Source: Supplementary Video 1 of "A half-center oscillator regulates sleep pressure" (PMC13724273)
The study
The authors record and manipulate sleep-control neurons that project to the dorsal fan-shaped body (dFBNs) in the brain of adult Drosophila, and ask how the activity of this cell population relates to sleep and to the need for sleep.

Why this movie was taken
It is part of the basic description of undisturbed dFBN activity in living flies. A head-fixed adult female with a translucent window implanted over the brain is imaged by two-photon microscopy. dFBNs express the calcium sensor GCaMP6f (driver R23E10-GAL4), which is brighter when calcium rises; it is shown in greyscale. The dendrites of both hemispheres are in one field, one group on the left of the frame and one on the right. The video is thresholded for display, so dim signal appears black. Images were acquired at 14.56 Hz in a continuous session of about 22 min; how playback frames map onto real time is not stated. No clock or scale bar is visible in the two frames checked. The sleep history of this fly is not given in the caption.

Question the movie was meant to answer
How does calcium in dFBN dendrites behave over time in each hemisphere, and is there any relation between the two sides?

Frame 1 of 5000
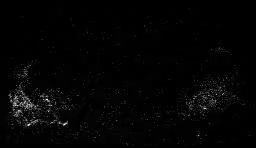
The dFBNs are a small set of sleep-promoting neurons, roughly a dozen per hemisphere, whose dendrites collect input in the protocerebrum on each side and whose axons meet in the dorsal fan-shaped body at the midline. In earlier work, activating them put flies to sleep and silencing them cut sleep. Sleep loss made them more excitable, partly through redox-sensitive control of their potassium channels, so their activity is thought to carry the pressure to sleep. GCaMP6f follows spiking and synaptic input through the calcium they bring into the dendrites, too slowly to resolve every spike. Filming both arbors together asks whether each side's calcium is steady, flickering or slowly swinging, and whether the two hemispheres rise together, independently or in turn.

At this moment neither arbor is silent, and calcium signal is stronger in the left one: a dense dendritic tuft and a thin neurite running toward the midline stand out, while the right arbor shows only a diffuse, speckled patch. The left dendrites may be in a more active phase, but unequal sensor expression or focal depth could produce the same imbalance, and thresholding exaggerates it. Only changes over time in each arbor can separate these. One frame also cannot tell whether the fly is asleep or awake.

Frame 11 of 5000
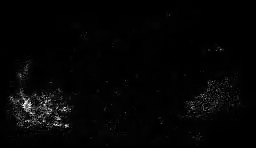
The left dFBN dendrites seem to carry somewhat more calcium than at the start, while the right arbor shows no comparable rise. On the left, signal now fills the part of the tuft nearer the midline, which was patchy before, and is strongest where branches converge near the stalk. This spread came within the first few frames and then held, so it is not single-frame flicker. If it is real, the left dendrites are probably receiving more synaptic drive or spiking more, with calcium entering across many branches at once. The right arbor remains a faint, even speckle, which would fit the two sides being driven separately.

The step is small, though, and thresholding or slight tissue movement could produce part of it, so I would not yet call it an activity bout. The thin neurite noted earlier now breaks into spots along the tuft's lower edge, so its identity as a separate process is uncertain.

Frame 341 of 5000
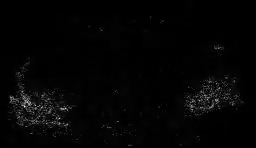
The left dFBNs went through a strong burst early in this interval, and the right ones now hold raised calcium. The left rise I was cautious about kept growing: by about frame 37 the convergence zone stood more than half again above its level at frame 11, the middle branch nearly double, and the stalk had joined in. By frame 73 most of it had drained away. So the earlier step was the start of an activity bout, probably several left neurons driven together. Smaller left rises followed, around 145 and 226, with lows between.

The right arbor stayed low through the burst and brightened only briefly in left lulls (64, 91, 199 to 217). From about frame 298 it rose across its whole width, with the short process above it, to about twice its level at frame 11, and has stayed high for some 45 frames while the left tuft sits low.

Unequal sensor expression may set the baseline imbalance, but cannot explain a right side that rises and falls. Synaptic drive or spiking on each side most likely varies over time, and here the two are mostly high in turn. That hints at alternation, perhaps through mutual inhibition. Shifting drive from upstream, or a slight brain tilt, could look the same.

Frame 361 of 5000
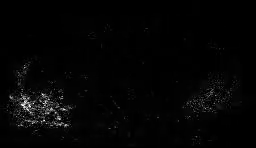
Activity in the dFBNs has swung back to the left: calcium has risen throughout the left dendritic tuft, most strongly where branches converge near the stalk, while the right arbor has sunk to a faint speckle. The two changes did not start together. The right side lost calcium first, with the left still near its earlier low level; the left then climbed and has held. This reverses the previous exchange, so alternation is now a better reading, though two exchanges could still be coincidence between independently fluctuating sides.

The order would fit release from inhibition: as right dFBNs quiet, left ones are probably freed to fire and draw calcium into many branches at once. A shared upstream circuit favouring each side in turn would look the same. Brain tilt is less likely, because it should change both sides together, and the left tuft kept its outline while its stalk barely brightened; a small focal shift remains possible.

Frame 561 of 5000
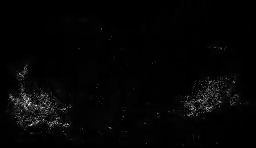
The left dFBNs kept the advantage for most of this interval, but as a run of short rises rather than steady activity: the gain at frame 361 was gone by 370, and the tuft peaked again around 415, 460 and 541 with falls between. The right arbor stayed weak, with small fluctuations, until it brightened across its width within about ten frames of the current one; the left tuft has meanwhile dimmed modestly, mainly in the convergence zone and middle branches. This is a third opposite change, but only a partial one, because the left is still active. It fits reciprocal inhibition or an upstream circuit that shifts drive between the sides, and equally two independently fluctuating populations. Which side moved first cannot be resolved here.

Midway, around frame 460, the left tuft briefly showed a sharp branching process, looping down the outer side, along the lower edge and out toward the midline, with no matching rise on the right. One or a few left dFBNs probably fired a burst that filled their main branches with calcium, although a momentary focal shift could expose the same processes. The continuous lower line makes the neurite I doubted earlier more credible as a real process.

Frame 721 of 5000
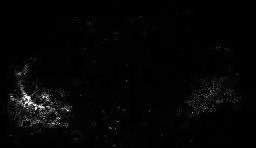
The left dFBNs end this interval with calcium concentrated in one continuous path, from the stalk through the convergence zone and into a middle branch reaching toward the midline, while the rest of the tuft and the right arbor are dim. One or a few neurons probably fired strongly and filled their main neurites while their neighbours stayed quiet, so the left population need not act as a unit. A focal shift could also bring this path into view as the lower-edge neurite fades.

The route here was not a simple exchange. The left flickered, then both arbors were weak by frame 613. The left recovered at the convergence zone around 640 with the right faint; the right then gained modestly around 658 with the left low; and both were low again by 685. At about 694 both rose together within ten frames, the left mostly along its lower and outer edges, and the right fell within the next ten. The smaller changes still run opposite, but this shared rise weakens my earlier preference for strict alternation: partly independent sides with some common drive would allow it. Brain movement could also change both at once.

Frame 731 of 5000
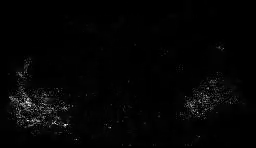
The left dFBNs have lost the concentrated calcium signal along the path from stalk to middle branch. It was gone within about five frames and has not returned. What remains is weaker, scattered signal across the tuft, still strongest where branches converge, with the lower-edge neurite again marked by bright spots. If this is activity, a brief burst in one or a few neurons has ended, and calcium is being pumped out of their main neurites while the rest of the population continues at a modest level.

The exchange of one path for another within the same tuft could mean that different left neurons took over. It also strengthens the focal-shift alternative, because a small change in depth would hide one process and reveal another.

The right dFBNs gained a little calcium, mostly in the part of the arbor nearest the midline. That leans toward opposite changes again, but it is too small and brief to restore my case for mutual inhibition.

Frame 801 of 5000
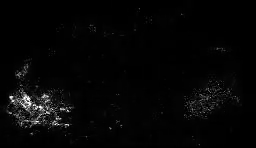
The left dFBNs have entered a strong, widespread calcium rise after a quiet stretch. Following a small, short-lived rise in the stalk and convergence zone, the left tuft sank to weak, scattered signal. Then, within about the last ten frames, calcium climbed sharply, to roughly double, in the convergence zone, outer edge, middle branches and lower-edge neurite together. Several left neurons were probably driven at once, by shared input or a joint burst. The stalk brightened much less, so calcium entry seems concentrated in the dendrites. Whether the rise lasts cannot be told yet.

The middle path and the lower-edge neurite are now bright together, which weakens my suggestion that a focal shift swaps one for the other, though a shift into better focus could still contribute.

The right arbor was not quiet. It rose clearly but briefly twice, around frames 748 and 784, each time while the left was low, and each rise was gone within about ten frames. It was already down before the left burst began and did not drop further during it. That order could be release of the left from right-side inhibition, or two sides driven separately; one event cannot decide.

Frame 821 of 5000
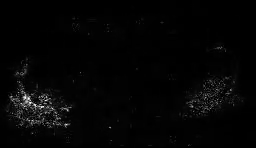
The widespread calcium rise in the left dFBNs was a brief peak. Within about seven frames calcium fell in the convergence zone, outer edge, middle branches and lower-edge neurite together, so the shared drive or joint burst has probably ended and calcium is being cleared across many dendrites. The left population did not go silent: by the end, the tuft still carries moderate signal, and calcium has partly recovered at the convergence zone and along the path into the middle branch, while the outer edge stays dim. Continued firing in some neurons would do this.

That path also stood out at frame 721. It may be a trunk where many neurites bundle, so my earlier reading of it as one or a few neurons is less secure.

The right dFBNs gained a little calcium as the left fell, and kept it during the left's partial recovery. That is another opposite change, but the right gain is small, and weak coupling or coincidence fits as well as mutual inhibition.

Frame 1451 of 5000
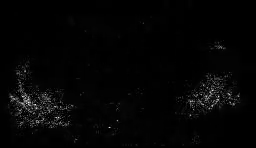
The dFBNs of the two hemispheres have traded places several times, though only loosely. As the left burst faded, the right arbor rose and stayed high from about frame 829 to 865, with the short process above it, while the left tuft sank. The right then fell within about ten frames, well before the left recovered around 946 to 1018. Later right rises were brief and mostly came between left ones. The left built a strong signal in the stalk and convergence zone around 1396 to 1441, at first with the right faint, and the right has now brightened as the left route weakens.

The left population also fired in separate groups. Around 1180 the outer and lower edges lit up, and around 1234 a sharp branching process did, with little gain in the convergence zone and middle branch. The process at 1234 has the same shape as the one at frame 460, so the same one or few neurons probably fired again. Each event was gone within about ten frames.

The exchanges at both ends of the interval revive the case for alternation, but between them the two sides are only weakly opposed. Reciprocal inhibition acting on some of the neurons, or an upstream circuit favouring each side in turn, could both do this.

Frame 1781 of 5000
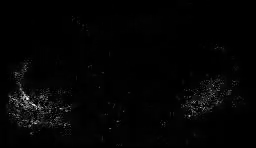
The left dFBNs end this interval with calcium in the stalk-to-middle trunk, after a much stronger burst along the same route midway. Around frames 1585 to 1594 the stalk, convergence zone and middle branch rose to about twice their level of shortly before, more than the rest of the tuft. Probably a subset of left neurons fired strongly, filling the bundled main neurites more than the fine dendrites. The trunk brightened again around 1738 to 1756 and is lit now, which could be one bout with a dip or separate short bursts. A focal shift could also sharpen it.

The right arbor did not simply do the opposite. It was high at the start, rose again around 1486 and then fell. During the strong left burst it was rising, and it peaked about ten frames later as the left collapsed. It stayed low while the left's lower branches brightened around 1630, was moderately raised from about 1666 to 1720 with the left diffuse, and climbed together with the trunk around 1756 before easing at the end.

So bursts along the trunk can overlap with right-side activity, which argues against a strict switch. Biased drive from upstream, or inhibition that reaches only some of the left neurons, fits better.

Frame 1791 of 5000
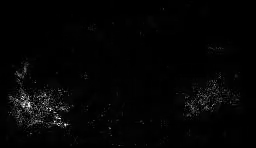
The left dFBNs stay active, but calcium has redistributed within their dendrites. The stalk-to-middle trunk lost its sharp, continuous signal within about seven frames, while the convergence zone stayed strong and calcium rose in the lower branches nearest the midline, at the end of the lower-edge neurite. One subset of left neurons has probably stopped bursting while another subset, or local synaptic input to those branches, has taken over. The trunk's quick loss, as around frame 731, makes two short bursts somewhat likelier than one sustained bout for the earlier bright trunk.

A small focal shift remains a serious alternative, because the stalk's thin lower segment faded along with the trunk and the convergence zone changed outline, as if a different depth were now in view.

The right arbor dimmed only slightly and stays a diffuse speckle, so this interval says little about coupling between hemispheres. A change confined mostly to one tuft does not need an exchange with the other side.

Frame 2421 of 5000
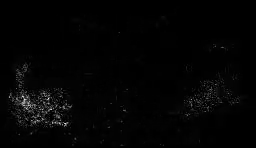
The left dFBNs burst along the stalk-to-middle route at least four times in this interval, around frames 1945, 1990, 2242 to 2278 and 2386 to 2413, and the right side took different positions around them. At first the left fell as the right gained slightly, then both sank, and the right rose alone for a moment around 1846. In the burst near 1990 the right was already climbing. By 1999 it had reached almost twice its recent level across the whole arbor as the left fell, so many right neurons were probably driven together. The short process above that arbor brightened too, and is probably part of the same cells. Around 2224 the right rose alone and was back down before the next left burst, and it stayed low through the last one. By the end the left carries widespread calcium, including its inner lower branches, and the right is faint.

The route lights up in the same shape each time, so the same few left neurons are probably bursting repeatedly. Between bursts both sides spent long stretches at subdued levels. Opposite extremes recur, but the order is not fixed: right activity can overlap a left burst, follow it or precede it. That fits graded, partly shared drive or weak inhibition better than a switch in which one side's fall immediately releases the other.

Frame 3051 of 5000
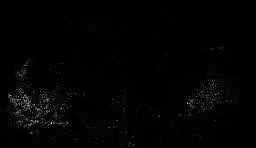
The right dFBNs led for much of this interval, and the left ones answered with short bursts. The right arbor rose around frames 2467 and 2557, again at 2602, and at 2665 reached its strongest level so far, about twice its usual one, across the whole arbor with the left tuft low. Many right neurons were probably driven together, for less than about 20 frames.

Between the last two of these rises the right dropped and the left fired. The convergence zone and inner branches rose first, around 2620; by 2629 calcium was concentrated in a thin, smooth line from the lower stalk to the middle branch, with a small bright patch beside its end. It was about as bright as earlier bursts on this route and gone by 2638. The same line and patch returned around 2710 and 2908. The recurring shape suggests the same few neurites each time, and a focal shift alone is less likely because the tuft kept its layout.

The sides were opposed at 2629 and 2665, but during the burst near 2710 the right stayed moderately active. By the end both are subdued, after one last brief right rise. Opposing coupling holds at the extremes, while the route bursts seem less tied to the right arbor than the rest of the left tuft. Graded bias still fits better than a switch.

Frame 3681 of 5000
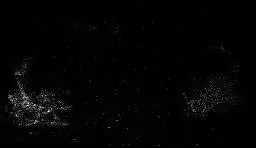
The dFBNs kept trading activity between hemispheres, and two brief left bursts stand out. At about frame 3493 the lower edge of the left tuft, and the upper stalk, lit up as a sharp continuous process at more than twice its usual level, with the stalk-to-middle route brightening about ten frames later. At about 3565 the outer edge and the inner end of the lower edge fired instead. Each was gone within about ten frames and the right arbor did not change clearly with either. Their shapes differ from each other and from the route, so different left neurons probably fired. A small focal shift could contribute, but the right arbor kept its usual signal.

The slower changes were more opposed. The left route rose around 3088 and the whole tuft around 3151; the right then rose around 3187 as the left fell, and again, with the process above it, around 3403 with the left low. Between these, both sides held diffuse, intermediate levels. By the end calcium has risen from the left stalk through the convergence zone into the middle branch, and the right is faint.

The right's two peaks with the left low add modest support for opposing coupling, while the edge bursts, which left the right unaffected, suggest that not all left neurons take part. Bursts shorter than a few frames could still be missed.

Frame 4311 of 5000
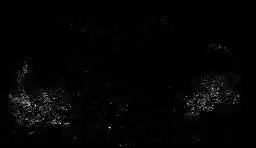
The dFBNs in the right hemisphere end this interval more active, with calcium raised across the whole arbor, while the left population keeps diffuse signal and has lost its concentrated stalk-to-middle path. The right had already been active earlier: it gained from about frame 3853 and at 3880 nearly doubled, with a sharp line across the arbor and a bright process above it, so one or a few right neurons probably burst on top of a general rise.

The left answered with events of different kinds. Its edges fired briefly around 3916 and 3943, the second as the branching process seen at 460 and 1234. Then, over about 4042 to 4069, calcium rose at the convergence zone and inner lower branches and moved into the stalk-to-middle route, with the right weak throughout. After that the left sank and stayed low while the right rose repeatedly and briefly, around 4141, 4213 and 4285, each rise fading within about 20 frames.

So the longest left bout fell in a right lull and the right's run of rises in a left lull, which supports opposing coupling. The edge events did not need a right lull: the right was moderately raised at 3916. At the last moment the right is high while the left is slightly above its recent low, so the opposition is a tendency, not a rule.

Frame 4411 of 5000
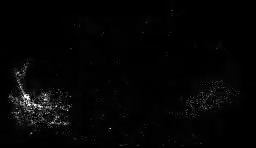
The dFBNs swung from the right hemisphere to the left, through a stretch in which both were subdued. The right arbor stayed active until about frame 4330, along with the short process above it, then declined. The left tuft stayed low until about 4375, then rose sharply within about 20 frames along the stalk-to-middle route and in the small patch beside it, to about twice its level before. That patch also accompanied the burst at 2629, so the same few left neurons are probably bursting again.

By the end the convergence zone is slightly weaker, but signal reaches farther along the middle branch and the lower-edge neurite is brighter. Probably other left neurons have joined, though the sharper stalk leaves room for a focal shift.

The right's main fall came some 20 to 40 frames before the left's burst. It recovered slightly just as the burst began, around 4384, then dropped again and is now weak. So its earlier decline was not caused by this burst, but the second drop could be. Slow release from inhibition or shifting upstream bias could explain the first part, and inhibition from the left the last.

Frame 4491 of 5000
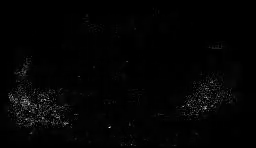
The dFBNs handed activity back toward the right hemisphere, but only after the left burst had died away, and only briefly. In the left dendrites, calcium left the stalk-to-middle route first, along with the small patch beside it, over some 20 to 30 frames. The inner end of the lower-edge neurite stayed bright longer, faded by about 4447, rose once more around 4456 and faded again, leaving diffuse signal across the tuft. That sequence supports my suggestion that other left neurons joined late: the first group probably stopped firing while a second continued for a little longer. A focal shift may add to the blurring of the stalk.

The right arbor stayed weak, with only small fluctuations, through the left's decline, and was lowest just after the left's last pulse. Its calcium then jumped to about twice that level across the whole arbor around 4483, while the left barely changed, and has already eased to a modest level at the current frame. The left fell some 20 frames before the right rose. This lag fits slowly shifting upstream bias or delayed recovery from inhibition better than immediate mutual release, although independent fluctuation could still produce a single such handover.

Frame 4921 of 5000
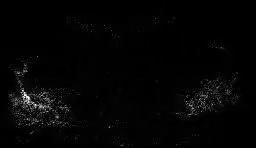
The left dFBNs burst twice along the stalk-to-middle route in this interval, and the right side held different positions each time. The right arbor first rose again, around frames 4510 to 4528, with the short process above it, while the left tuft briefly brightened and then sank; it had faded by 4564. After a long quiet stretch the left route and the small patch beside it lit up sharply around 4726 and drained over about 20 to 30 frames, with the right weak throughout. The right then had its own clear rise around 4789, with the left low. Calcium next gathered slowly at the left outer edge, over about 4816 to 4879, and the inner branches brightened briefly around 4897. By the end calcium is concentrated in the stalk-to-middle route again.

The route has the shape it had in the earlier bursts, so probably the same few left neurons fire intensely each time, while the outer edge, which rose without the route, belongs to others. The sharper stalk leaves room for a focal shift.

The sequence right, left, right, with each side low during the other's peak, supports opposing coupling. The right arbor holds moderate calcium during the present burst, however, so the opposition is still a tendency; biased, partly independent drive would allow both.

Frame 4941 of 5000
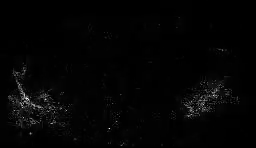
The left dFBNs are coming down from their burst without going quiet. Calcium at the convergence zone fell within about ten frames, while the right arbor also weakened slightly. Signal then thinned across the left tuft, especially in the branches nearest the midline, leaving the stalk and the start of the middle route as its clearest path. Most of the burst's extra drive has probably ended, with calcium being cleared from the fine dendrites while a few neurons keep firing along the main route.

The stalk now looks more continuous, but I would not read that as new calcium entry: detail sharpened in both arbors at once, so focus or image processing is the likelier cause.

The right arbor then regained moderate signal, mostly along its middle, as the left thinned. The shared early dip and this small later opposite change fit partly independent drive with a weak opposing bias; neither is large enough to separate mutual inhibition from upstream control.

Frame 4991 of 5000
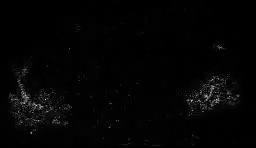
The dFBNs end the movie with the balance tipping toward the right hemisphere. In the left dendrites calcium has gone down in the convergence zone and middle branch, leaving diffuse, modest signal across the tuft, though the stalk is still faintly lit, so the few neurons I thought were still firing there have probably slowed rather than stopped. The right arbor did not wait for that: it first peaked around frame 4960, while the left stalk was still bright, eased, and has peaked again in the last frames, with a short central neurite and the small process above the arbor standing out. Many right neurons probably became more active, a few of them strongly.

Earlier, both arbors dimmed, sharpened and blurred again together. Such matched, rapid changes look more like focus or image processing than common drive, which also weakens my reading of the previous shared dip as activity.

Left decline and right rise overlap here, unlike the last handover, in which the left fell clearly first. The lag is therefore not constant. Slowly shifting, biased drive or weak inhibition remain possible. Dendritic calcium alone cannot separate these, nor link the swings to sleep.

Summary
The dFBNs on each side collect input in a dendritic arbor, and GCaMP6f reports the calcium brought in by spiking and synaptic drive. In earlier work these cells promoted sleep and became more excitable after sleep loss (PMC3969244).

Neither side held a steady level. The right arbor rose in brief peaks across its whole width, usually gone within about ten frames; its longest high stretches were about 298 to 343 and 829 to 865, its strongest peak was at 2665. The left fired in several distinct patterns: bursts along the stalk-to-middle route (37, 721, 1594, 1990, 2386, 2629, 4402, 4726 and more), brief rises of the convergence zone with the inner lower branches, sharp processes along the outer and lower edges (460, 1234, 3493, 3565, 3943), and one tuft-wide burst at 802. The left's typical level fell by about a quarter from start to end, the right's by only about 6%; bleaching, slow focal drift or less activity could explain this.

Playback is not mapped to real time. If 22 minutes are spread evenly over 5000 frames, ten frames are about 2.6 s; if every acquired frame is shown, about 0.7 s.

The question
Dendritic calcium fluctuates in both hemispheres, and the two sides oppose each other, weakly but beyond chance. Once slow trends are removed, the correlation between the whole arbors is about -0.16, strongest with no delay. The high states separate better: the left inner branches and the right arbor were raised together in 13 sampled frames where chance predicts about 29, and this avoidance is gone about 25 frames to either side. The left stalk and outer edge show no such relation to the right.

The opposition is not absolute. Both sides rose at 694, and the right was active during route bursts near 1594, 1756, 1990, 2710 and 4924. No regular rhythm stood out at one sample every nine frames, and faster alternation would be blurred. Reciprocal inhibition is plausible, since dFBNs release glutamate, which opens chloride channels in flies (PMC12443607). Biased shared drive or tilt of the brain would also give opposite signals. Every-frame, unthresholded traces are needed.

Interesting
First, the opposition seems carried by part of the left population. The route group bursts with little regard to the right, while the inner-branch group avoids it. Confidence is moderate; the regions overlap and this is one fly. Silencing one hemisphere's dFBNs, or blocking their glutamate release, while imaging the other would test the cause.

Second, individual neurons or small groups can be recognised. The route returned in nearly the same shape throughout the movie, and the branching process of 460 came back at 1234 and 3943. In the paper's soma movie, too, neighbouring cell bodies fire largely at different times. Confidence is high that the patterns recur, moderate that each is one or a few cells. Sparse labelling with volumetric imaging would settle it.

Third, one side sometimes fell well before the other rose (4411, 4491), but elsewhere the changes overlapped, and no delay stood out over the whole movie. Confidence in a consistent lag is low.

The left is brighter in almost every frame. Unequal expression, depth or thresholding is at least as likely as real bias; many flies and a reference fluorophore would tell, and comparing rested with sleep-deprived flies would show whether the swings track sleep need.

